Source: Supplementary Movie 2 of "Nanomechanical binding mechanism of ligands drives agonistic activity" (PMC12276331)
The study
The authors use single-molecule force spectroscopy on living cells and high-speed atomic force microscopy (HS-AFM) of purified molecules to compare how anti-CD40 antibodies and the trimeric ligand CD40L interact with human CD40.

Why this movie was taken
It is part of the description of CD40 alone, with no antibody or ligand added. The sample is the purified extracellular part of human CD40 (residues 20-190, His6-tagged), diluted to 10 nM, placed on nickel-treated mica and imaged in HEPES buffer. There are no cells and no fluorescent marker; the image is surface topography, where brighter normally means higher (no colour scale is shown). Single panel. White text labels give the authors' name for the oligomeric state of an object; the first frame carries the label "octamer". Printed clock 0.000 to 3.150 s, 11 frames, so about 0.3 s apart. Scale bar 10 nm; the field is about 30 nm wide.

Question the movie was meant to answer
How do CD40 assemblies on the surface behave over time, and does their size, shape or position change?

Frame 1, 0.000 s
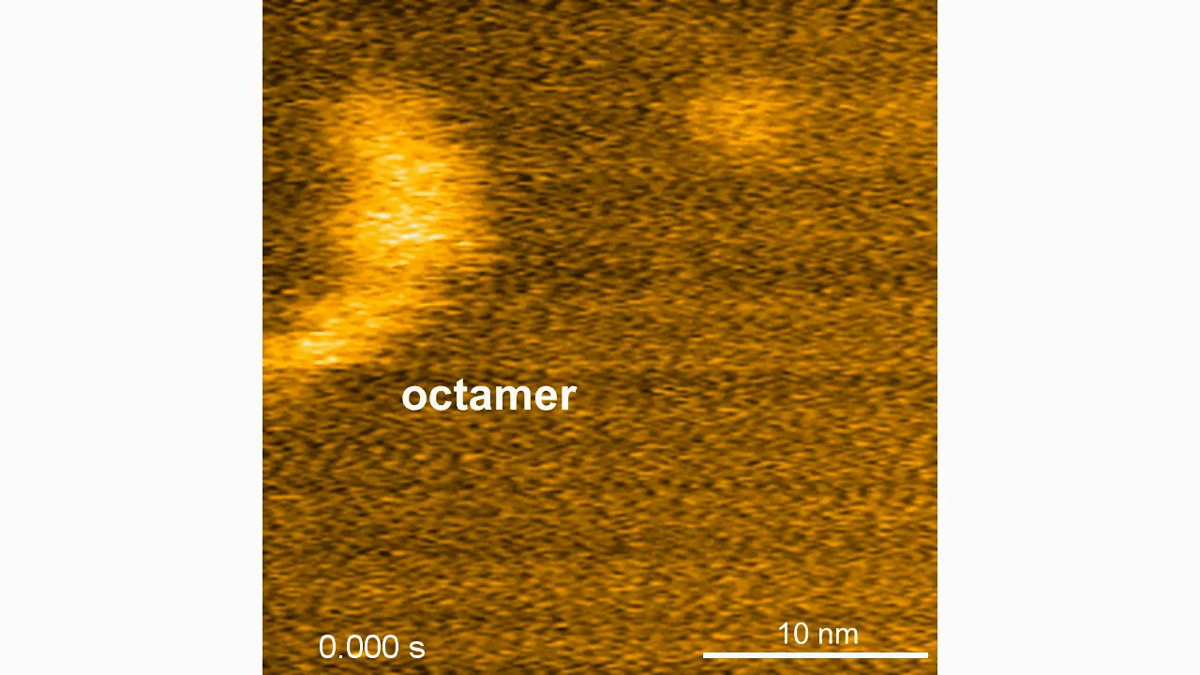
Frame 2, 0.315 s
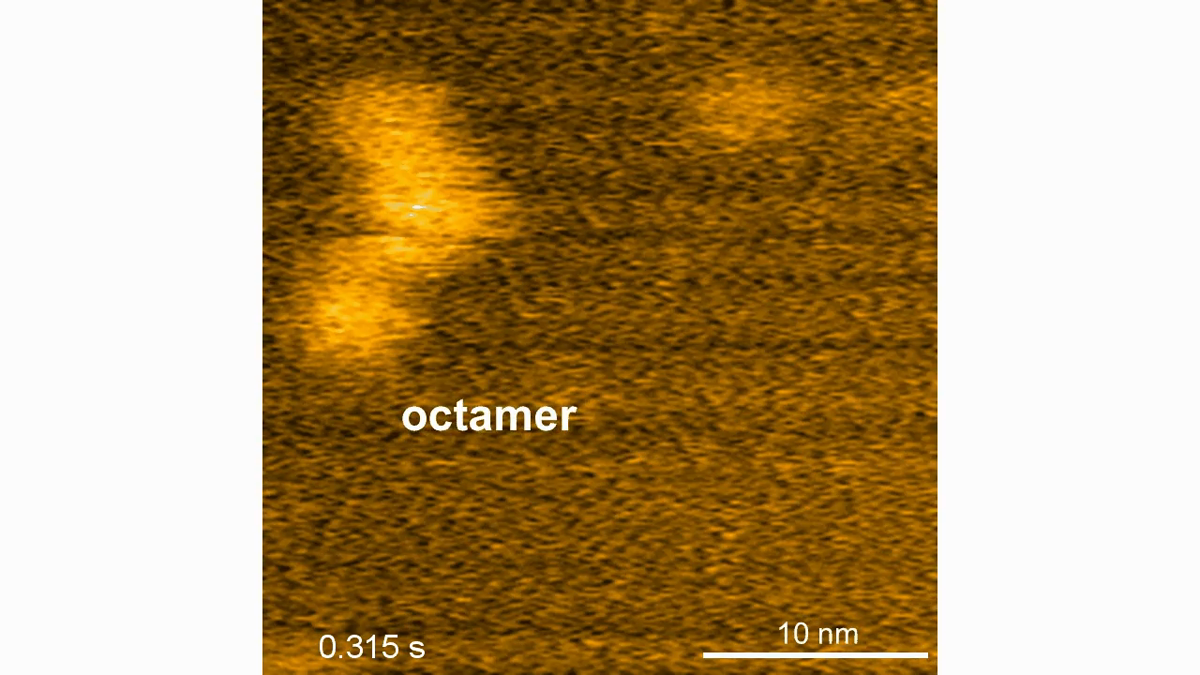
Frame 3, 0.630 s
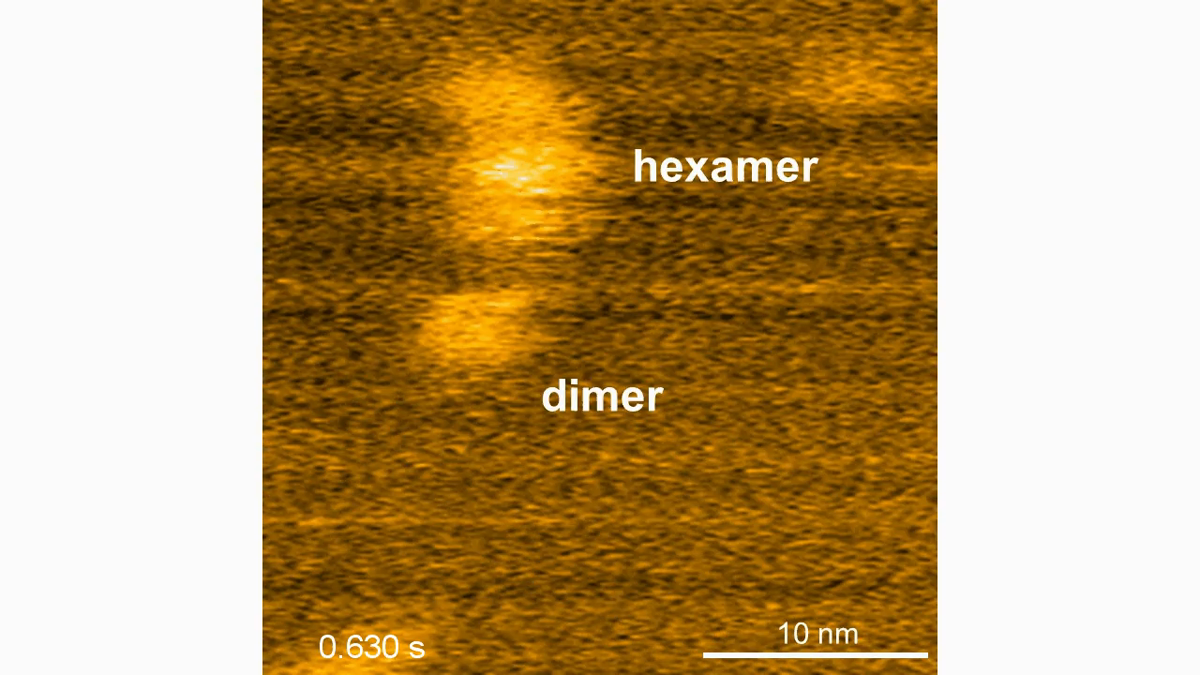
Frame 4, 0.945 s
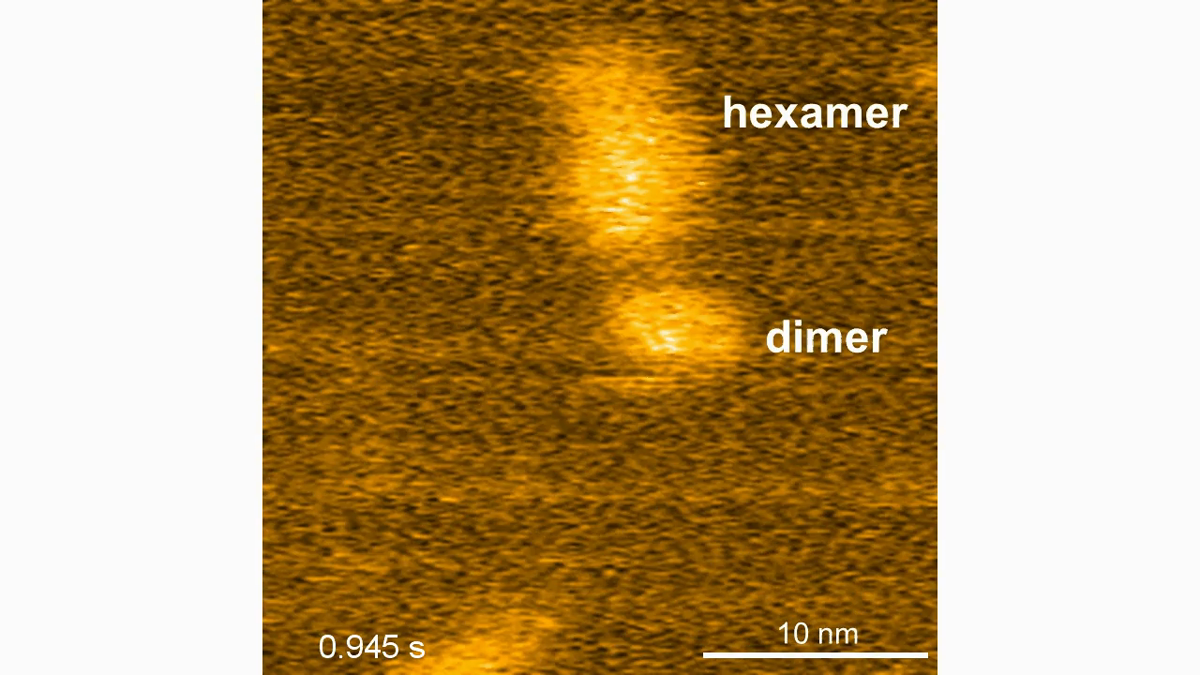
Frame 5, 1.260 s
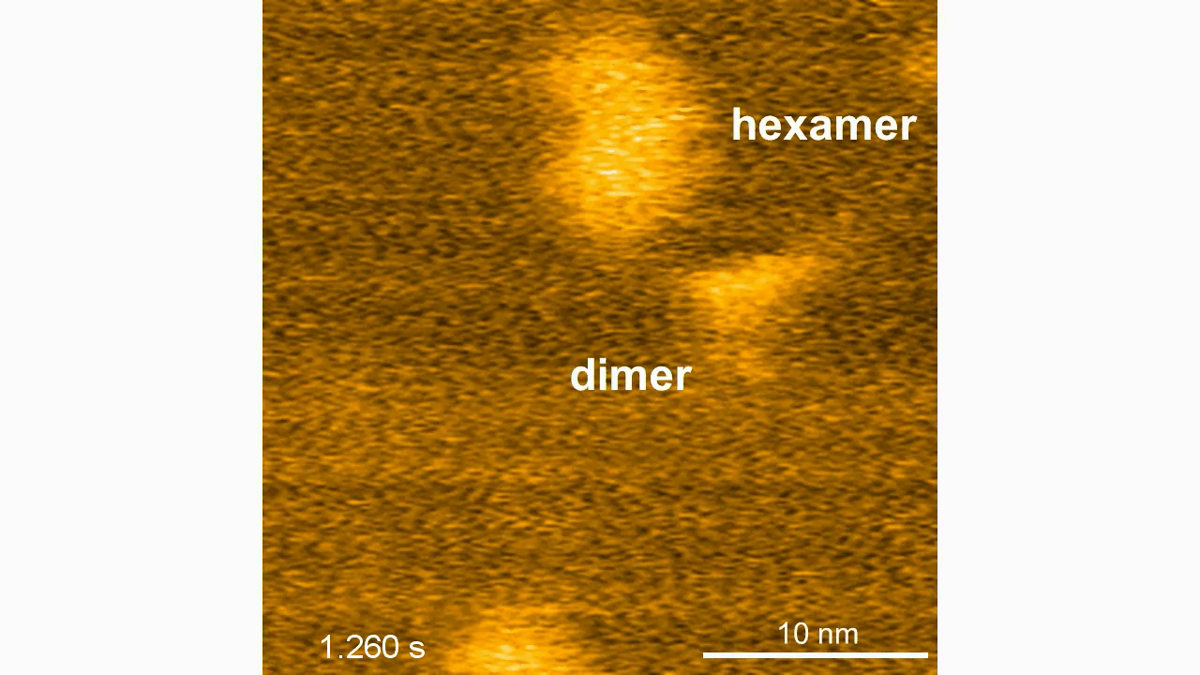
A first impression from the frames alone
CD40 octamer sheds a two-receptor piece in one step, without ligand. Frames: at 0.315 s the lobe is joined to the body by a substantial waist. At 0.630 s it is a separate particle, and the authors' labels change from octamer to hexamer plus dimer. The freed piece covers about a quarter of the combined footprint, as two of eight would, and it stays one particle while in view. Inference: contacts within the pair outlast the contact that broke, so assemblies may be built from dimers with weaker links between them. All the labelled states (8, 6, 2) are even. Known from other work: CD40 can dimerise without ligand. Limits: this is one event, subunits are not resolved, and the counts rest on the labels.

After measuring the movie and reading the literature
CD40 cluster sheds piece; pairing not shown
In one filmed event, a surface-bound cluster of CD40 receptor ectodomains loses a small piece without ligand, which the paper already reports; that such clusters come apart in pairs is untested here, and the paper's own count of cluster sizes shows no overall preference for even numbers.

The reader's inference lacks the tests it needs. Shedding in pairs requires step sizes from many events, and there is one. It predicts more even than odd assemblies; the paper's census does not show this. It requires proof that the piece is two receptors, and the movie has no height scale.

The event itself is largely as described. In frames 1-2 a lobe joins the main body by a neck 5-6 nm wide, over four times the highest bridge found on empty background. By frame 3 the neck has lost two thirds of its height. The break is less clean than 'one step': a faint ridge remains in frame 3 (21 against a null maximum of 8), the gap partly refills in frame 4 (38), and the objects are fully apart only from frame 5. A neighbouring particle shows a shared drift of about 5 nm, but the piece also moves around and away from the body, so drift did not make the gap. The streaked piece exits along the scan lines, so a push from the tip cannot be excluded. It holds 22-29% of the signal, as the reader said.

The paper already reports this. The movie's title names an octamer splitting into a dimer and a hexamer, and Fig. 2d prints it with the same labels.

The even numbers are volume-based labels. From trimer to octamer, the census of 111 assemblies gives about 23 even and 26 odd (even fraction 0.47, 95% interval 0.33-0.62). In review the authors withdrew a sentence saying hardly any trimers or pentamers were found, and they suggest higher-order assemblies form by a mechanism other than the known dimer contact. In the reader's favour, the one field in Fig. 2a has seven even labels to one odd (p = 0.07), and tetramers outnumber trimers and pentamers. A modest even preference is therefore not excluded.

Counting is soft. The signal share also fits 1:3, 2:7, 3:7 or 3:8 on the paper's peak volumes. The 'dimer' footprint (13-15 nm2) is no larger than that of Movie 1's 'monomers' (17-21 nm2), though it is probably taller, given the figure's scales. When those monomers merge, their summed signal drops by roughly a fifth, so volume is not conserved.

None of four other opened movies shows a CD40 assembly splitting. Dimer-unit assembly is established for Bax through an excess of even species, the evidence missing here. What remains is one published event with an untested inference attached.

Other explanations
1. The piece is not two receptors. About 35%. FOR: on the paper's peak volumes, the share 0.22-0.29 also fits 1:3, 2:7, 3:7 and 3:8; half-height footprint 13-15 nm2 against 17-21 nm2 for Movie 1 'monomers'; setting the body peak to the 2.0 nm top of Fig. 2d gives 18-30 nm3 for the piece and 63-78 nm3 for the body, below the hexamer peak of 93. AGAINST: the upper part of 18-30 nm3 (frame 4) is dimer range; Fig. 2d's scale implies the piece is taller than Movie 1's objects; the authors' raw data and mask differ.
2. Two particles in loose contact, not one bound octamer. About 20%. FOR: narrow neck, tip broadening, renewed contact in frame 4. AGAINST: neck is 67-78% of lobe height and 5-6 nm wide in two successive frames.
3. Tip-driven dislodgement as a contributor. About 40%, can coexist with the others. FOR: streaking in frames 5-6 and exit along the scan lines. AGAINST: setpoint 85-90% of about 3 nm, body not displaced later. No force-varied control, so untested.
4. False gap from drift, line noise or levelling. Under 5%: the piece moves relative to the body and leaves; neck in frames 1-2 is over four times the null maximum.
5. Dimer units with weaker links between them (the reader's). About 10%; evidence above.

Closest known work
Nearest: PMC12276331 (source; opened). Same event, labels and frames. Left as new: only the inference that dimers are the units, which its census does not support, so nothing established is new.
PMC5386471 (opened, passages): ligand-free self-assembly of CD40 and relatives, homo-dimers or -trimers. Differs: cells and FRET, no disassembly.
PMC7859260 (opened, passages): PLAD dimers/trimers and simulated transmembrane oligomers including dimers of trimers. Differs: transmembrane parts, simulation.
PMC4557355 (opened, passages): Bax oligomers built from dimers, shown by excess of dimers, tetramers and hexamers. Same kind of rule; different protein, and it has the population evidence.
PMC3624471 (CRD1 of CD40 mediates self-assembly): tried, not in the open collection.
PMC12432253, PMC7140660: search abstracts only.

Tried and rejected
Drift or scan-line gap as the cause. Signal share as a receptor count: fits five pairings. Absolute volume through Fig. 2d's colour bar: depends on an assumed peak height, cannot overturn the labels. Movie 1 as a volume ruler: the pair's signal falls from 2188-2499 (frames 7-10) to 1594-1962 (frames 11-14) while the two references vary by about 10-20%; tip state also changes footprints later. A check returned no output and was rerun as a check.

